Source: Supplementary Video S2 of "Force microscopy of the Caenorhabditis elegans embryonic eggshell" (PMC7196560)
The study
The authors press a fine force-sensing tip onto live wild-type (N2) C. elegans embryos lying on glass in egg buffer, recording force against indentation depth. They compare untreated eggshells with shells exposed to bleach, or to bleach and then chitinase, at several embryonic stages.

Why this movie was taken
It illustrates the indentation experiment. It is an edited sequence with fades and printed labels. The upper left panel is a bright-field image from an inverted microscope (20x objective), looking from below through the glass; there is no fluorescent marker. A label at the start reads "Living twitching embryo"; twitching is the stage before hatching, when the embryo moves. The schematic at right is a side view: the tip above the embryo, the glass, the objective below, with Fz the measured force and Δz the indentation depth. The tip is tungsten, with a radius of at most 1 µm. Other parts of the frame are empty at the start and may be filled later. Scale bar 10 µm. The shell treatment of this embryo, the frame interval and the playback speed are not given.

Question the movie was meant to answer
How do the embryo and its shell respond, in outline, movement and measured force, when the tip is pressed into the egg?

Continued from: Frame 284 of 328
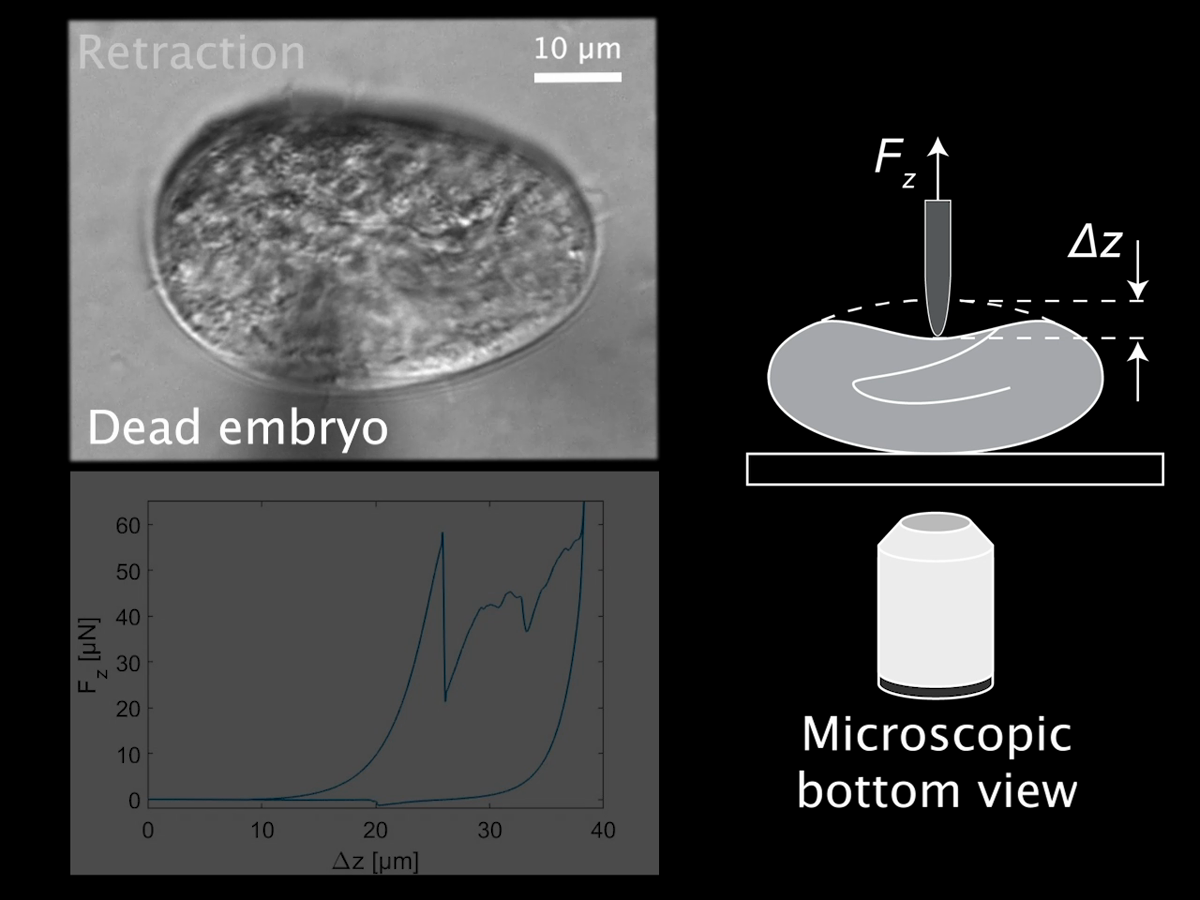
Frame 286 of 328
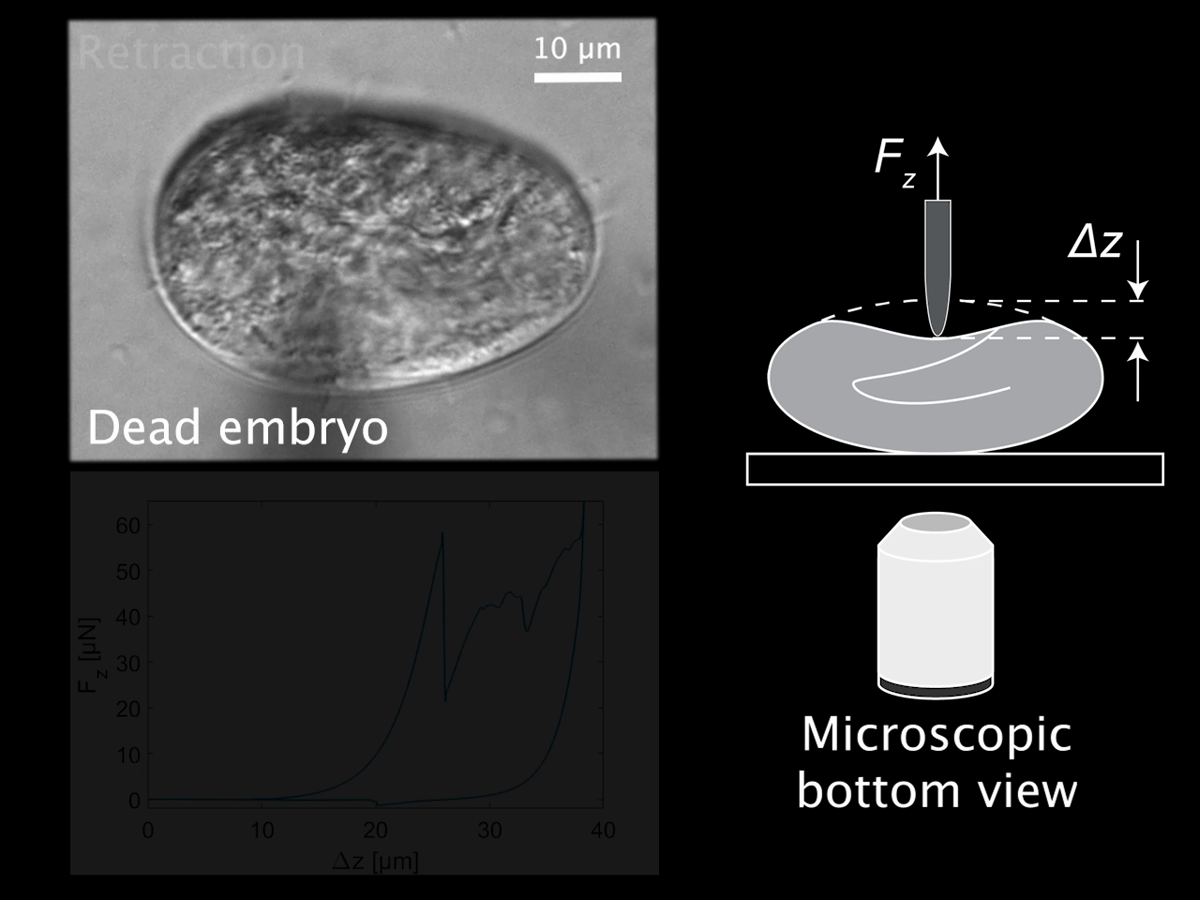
The punctured embryo still shows no resolvable movement. Its granular tissue and the fine lines near the former tip site keep their places, and no fold rolls or cleft reopens. The shell holds the same oval form and smooth dark rim, without visible outflow or sagging. The force record was already complete, so its fading adds nothing about the egg's mechanics.

The video is running in this interval, and changes within the egg are no larger than those in the surrounding buffer, so the embryo's stillness is real. Two frames are too few, however, to separate death from paralysis or a pause between contractions. The stronger evidence for lethal damage remains the loss of distinct folds as the tip withdrew after puncture and the failure to resume rolling afterwards.

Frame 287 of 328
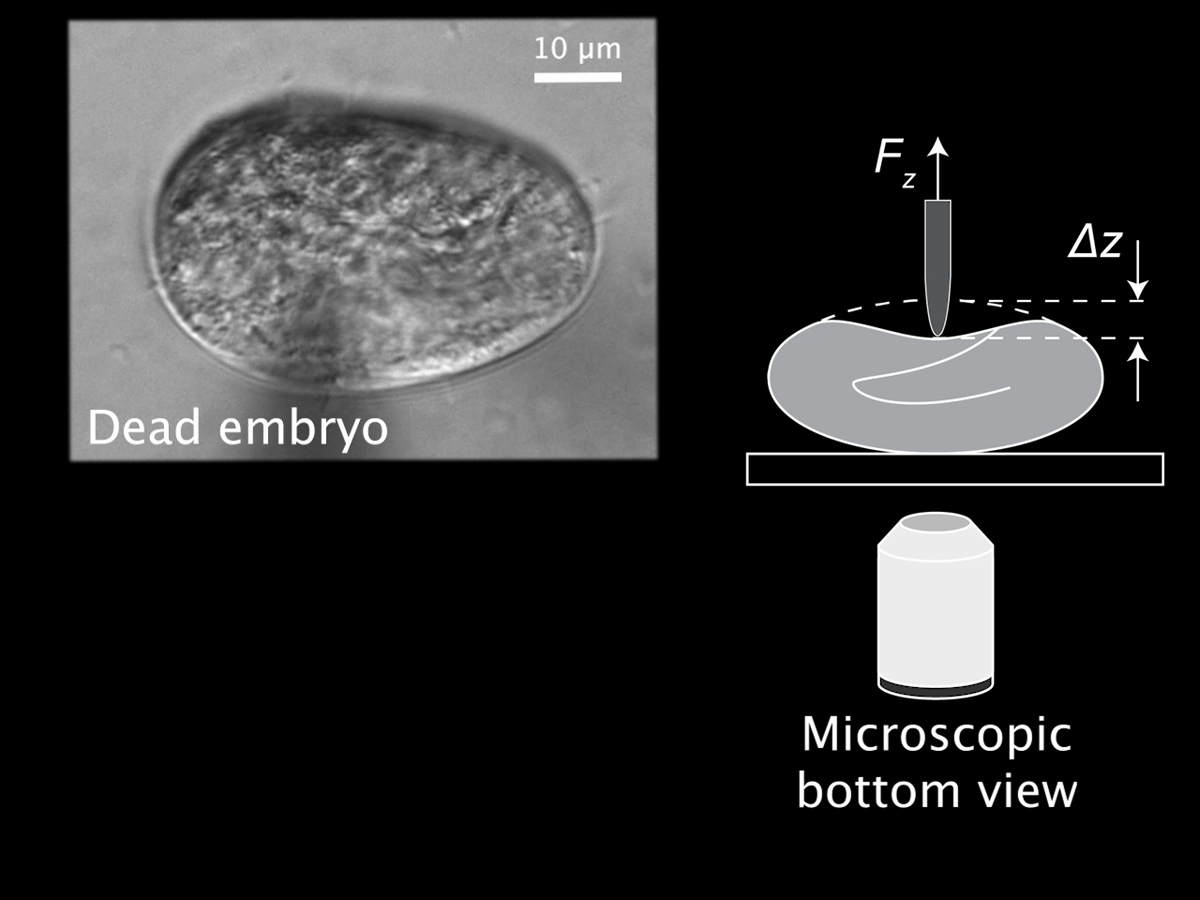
This frame adds no new evidence about the punctured embryo or its shell, because the video image is a repeat of the one before it. The granular tissue, the fine lines near the former tip site, the oval outline and the smooth dark rim match for that reason, not because the egg was observed to stay still. The finished force plot and the retraction label have simply been edited out, so their disappearance says nothing about the egg's mechanics.

With the force record gone, any further evidence must come from the tissue itself. Renewed rolling or a returning cleft would argue against the "Dead embryo" label, while longer stillness in running video would support it.

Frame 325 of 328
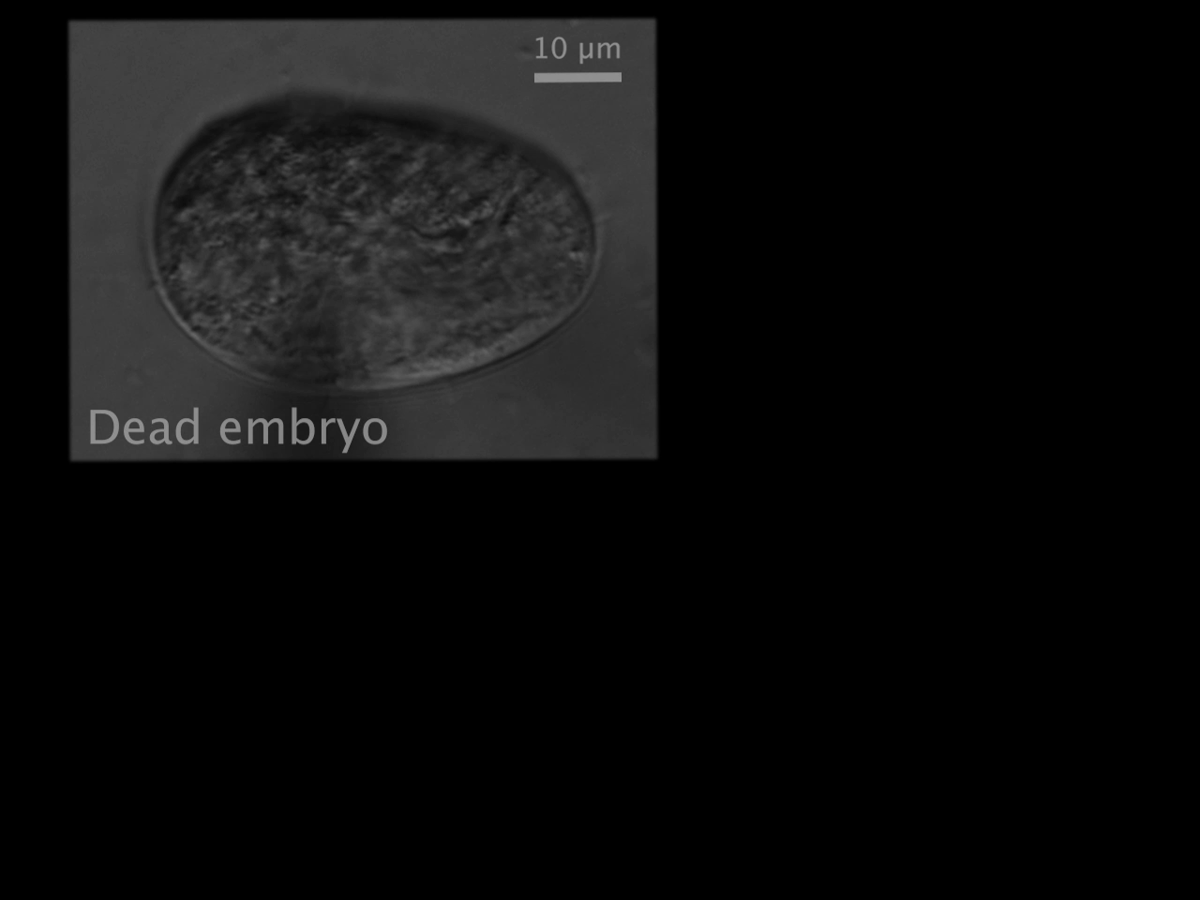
The punctured embryo stays still for as long as the video runs, but that is only briefly. For the first eight frames or so of this interval the fine grain and buffer keep changing while granules and the fine lines near the former tip site keep their places, with no rolling fold and no returning cleft. After that the video is held on one image until the closing fade, so most of this long stillness is editing and says nothing about the embryo.

The case for death therefore rests on running video: from the tip's release until the image is held, some forty frames, no fold moves, whereas after the first indentation the folds rearranged visibly within about ten. Muscle activity has probably stopped, through tissue rupture or loss of the internal environment once the barrier was breached. Lasting paralysis would look the same, and the movie gives no test of recovery.

While the video runs, the shell keeps its oval form and smooth dark rim, with no sagging or outflow; the flank opposite the rim moves out by only about 0.1 µm, so slow recovery is nearly complete. The shell can evidently hold its shape without a moving embryo inside, while tissue probably plugs the wound.

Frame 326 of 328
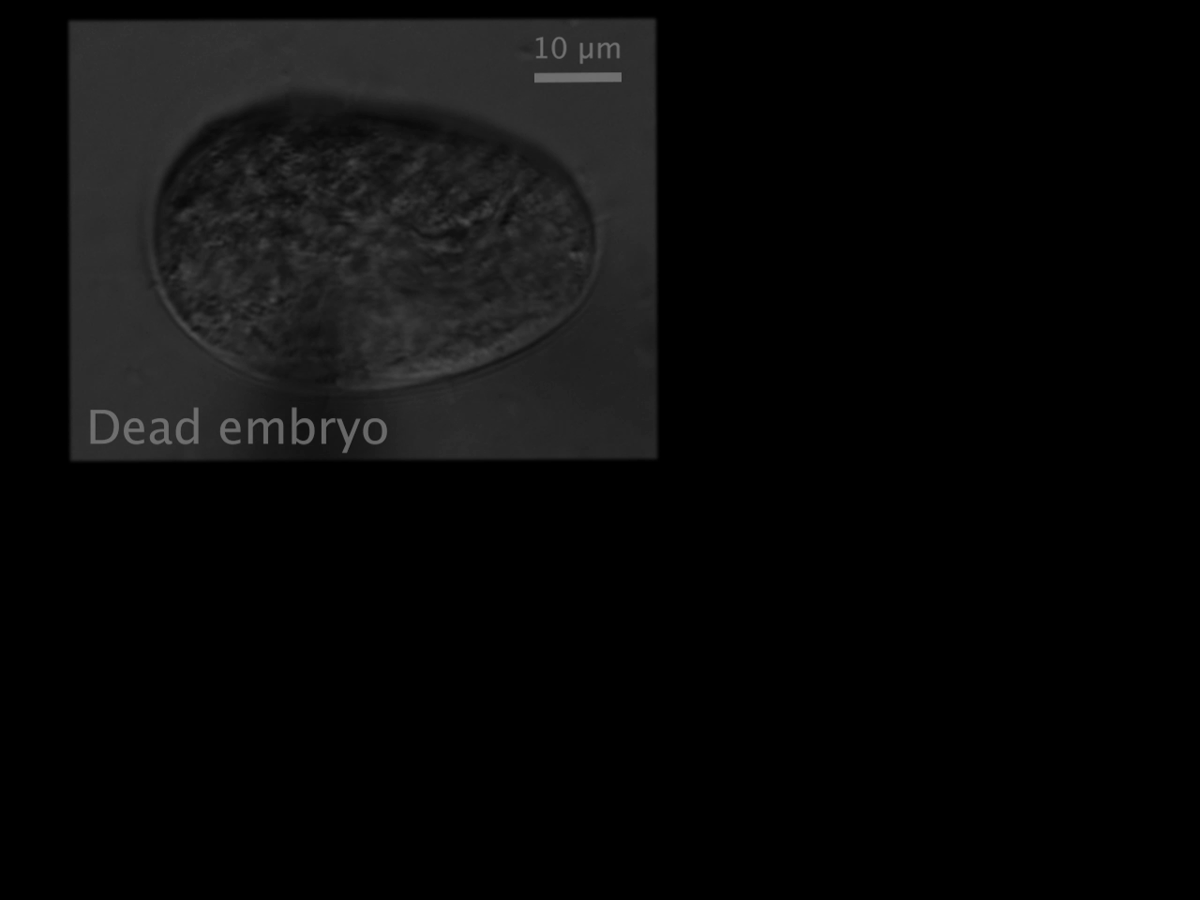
This frame cannot report on the punctured embryo or its shell, because the same held image is simply fading out. The granular tissue, the fine lines near the former tip site, the oval outline and the smooth dark rim match for that reason, and the dimming is not a change in the tissue's opacity.

The case for death rests instead on the folds lost as the tip withdrew after puncture and on the stillness while the video was still running. Lasting paralysis cannot be excluded, nor can slow leakage or swelling through the wound. What the movie does support is a contrast within one egg: the embryo kept moving after the first indentation, from which the shell largely recoiled, but showed no renewed movement after the second, in which the force record indicates a tear.

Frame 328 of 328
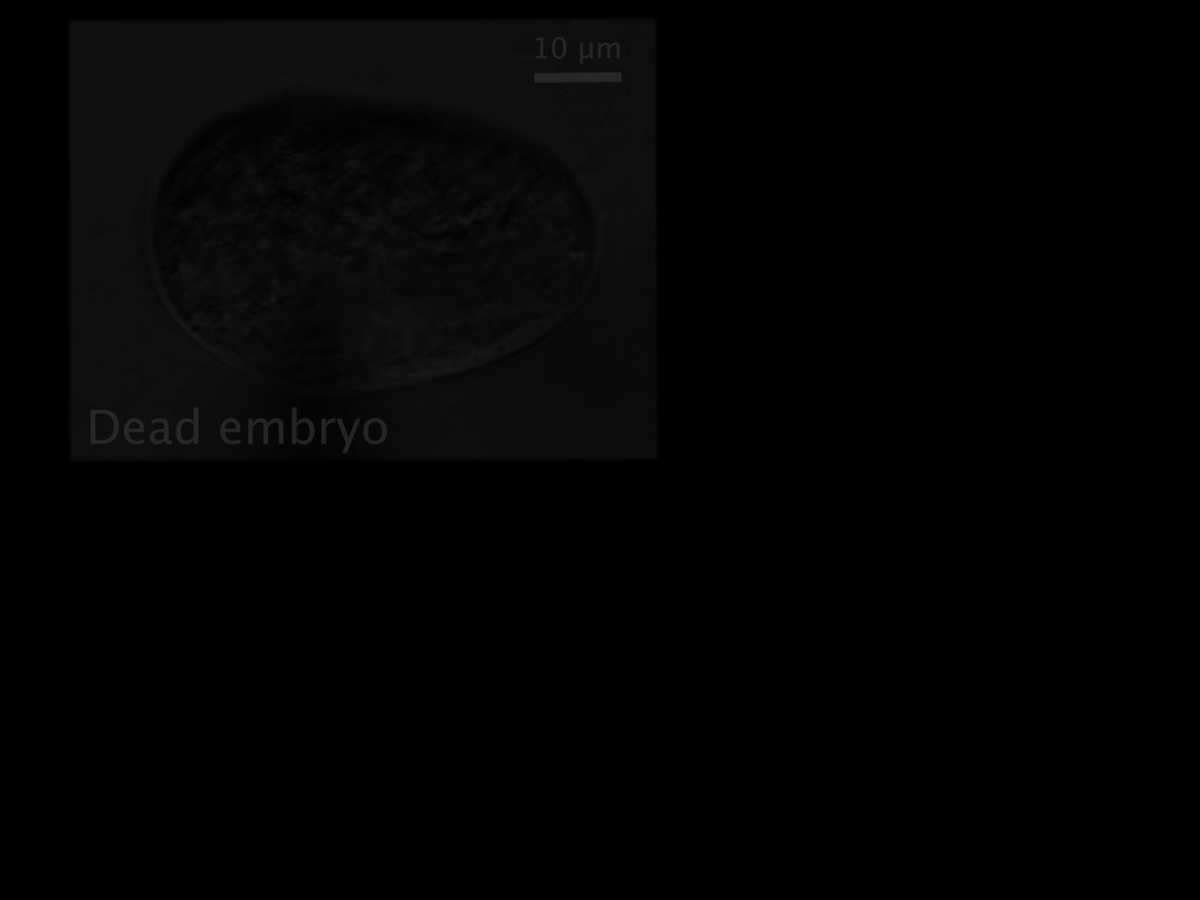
The movie fades out on a held image of the punctured embryo and its shell, so these last frames could not show a weak contraction or slow leakage even if one occurred. The evidence for death remains the lost folds and the shorter stillness recorded while the video was still running.

The movie ends with two distinct outcomes in one egg. It recoiled from the first indentation and the embryo kept twitching, but after the force drop near 58 µN in the second, movement did not return. Tearing followed by deep tissue compression probably killed it, although the movie cannot say which was decisive. No force trace was shown for the first indentation. Its bulged flank moved out about as far as it did at roughly 20–40 µN in the second, so the first load was probably of that order, below puncture, if the shell's stiffness had not changed. It may nevertheless have weakened the shell before the second.

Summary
A late *C. elegans* embryo, folded inside its eggshell, bends with its body-wall muscles while the stiff shell holds the oval. No frame interval is given, so times are frame numbers. The folds shifted by frame 43. By frame 72 a first indentation had flattened and widened the egg; fluid and tissue probably pushed the shell outward. The image was then held until frame 100. By frame 142 the shell had largely recoiled, and the embryo kept moving through frame 168.

A second indentation, with a force trace, began by frame 161. Force rose from contact near Δz 10 µm to about 58 µN near 26 µm, then dropped to about 21 µN as the egg jumped by about 1 µm (frames 200–202), probably as the shell tore. The tip reached 38 µm, with force beyond 60 µN, and withdrew along a much lower curve; distinct folds faded during withdrawal (about 226–248). At frames 254–255 a slight pull on the tip released and the outline stepped outward. The embryo then stayed still until about frame 295, while the shell kept its oval form. The image is held from there to the end and adds no evidence.

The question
The movie answers this partly. In outline, the egg broadens by a few micrometres under load, shifts or rolls slightly, and narrows again on retraction (72, 142, 199, 251). In movement, the embryo resumes rolling after the first indentation (125–168) but shows none after the second (255–295), matching the "Dead embryo" label; paralysis is not excluded. In force, the egg stiffens, fails abruptly near 58 µN, resists again and returns little of the work (175–270). The hole itself is not seen, but the force drop, the jump of the egg and the authors' "Shell puncture" label coincide. The first indentation has no trace; its spread suggests roughly 20–40 µN if stiffness was unchanged. The shell treatment is unknown, and one egg cannot show variability.

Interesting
1. The embryo's folds survived the puncture and deepest compression, then gave way to uniform granules during withdrawal. This could mean ruptured tissue or collapse after the permeability barrier failed; defocus is possible. Confidence is moderate. Membrane and muscle markers, a dye-entry assay and focal stacks would separate these.

2. The tip was pulled by slightly more than 1 µN until Δz near 20 µm, then released abruptly, and the egg widened by about 0.3 µm in the same step. The pull therefore reached the shell. Whether tissue, torn shell or inner membrane clung to the tip is uncertain. Labelling the chitin layer and membranes, and comparing unpunctured retractions, would test this.

3. Before puncture the shell's flank had a lobed bulge whose notches travelled with the rounded body fold; afterwards it was a smooth rim. The living body may press a flexible shell outward, or lie out of focus at its edge. Confidence in the link is good, in the cause low. A labelled shell and focal stacks in paralysed embryos would distinguish them.

4. The punctured shell kept its oval form without visible outflow, and one flank crept outward by under 1 µm after release (255–295). The wall may support itself and recover slowly, or tissue may plug the hole while fluid moves. Confidence is low, because slow leakage would be missed. A fluorescent tracer around the embryo, longer imaging and gentle re-indentation away from the wound could tell.

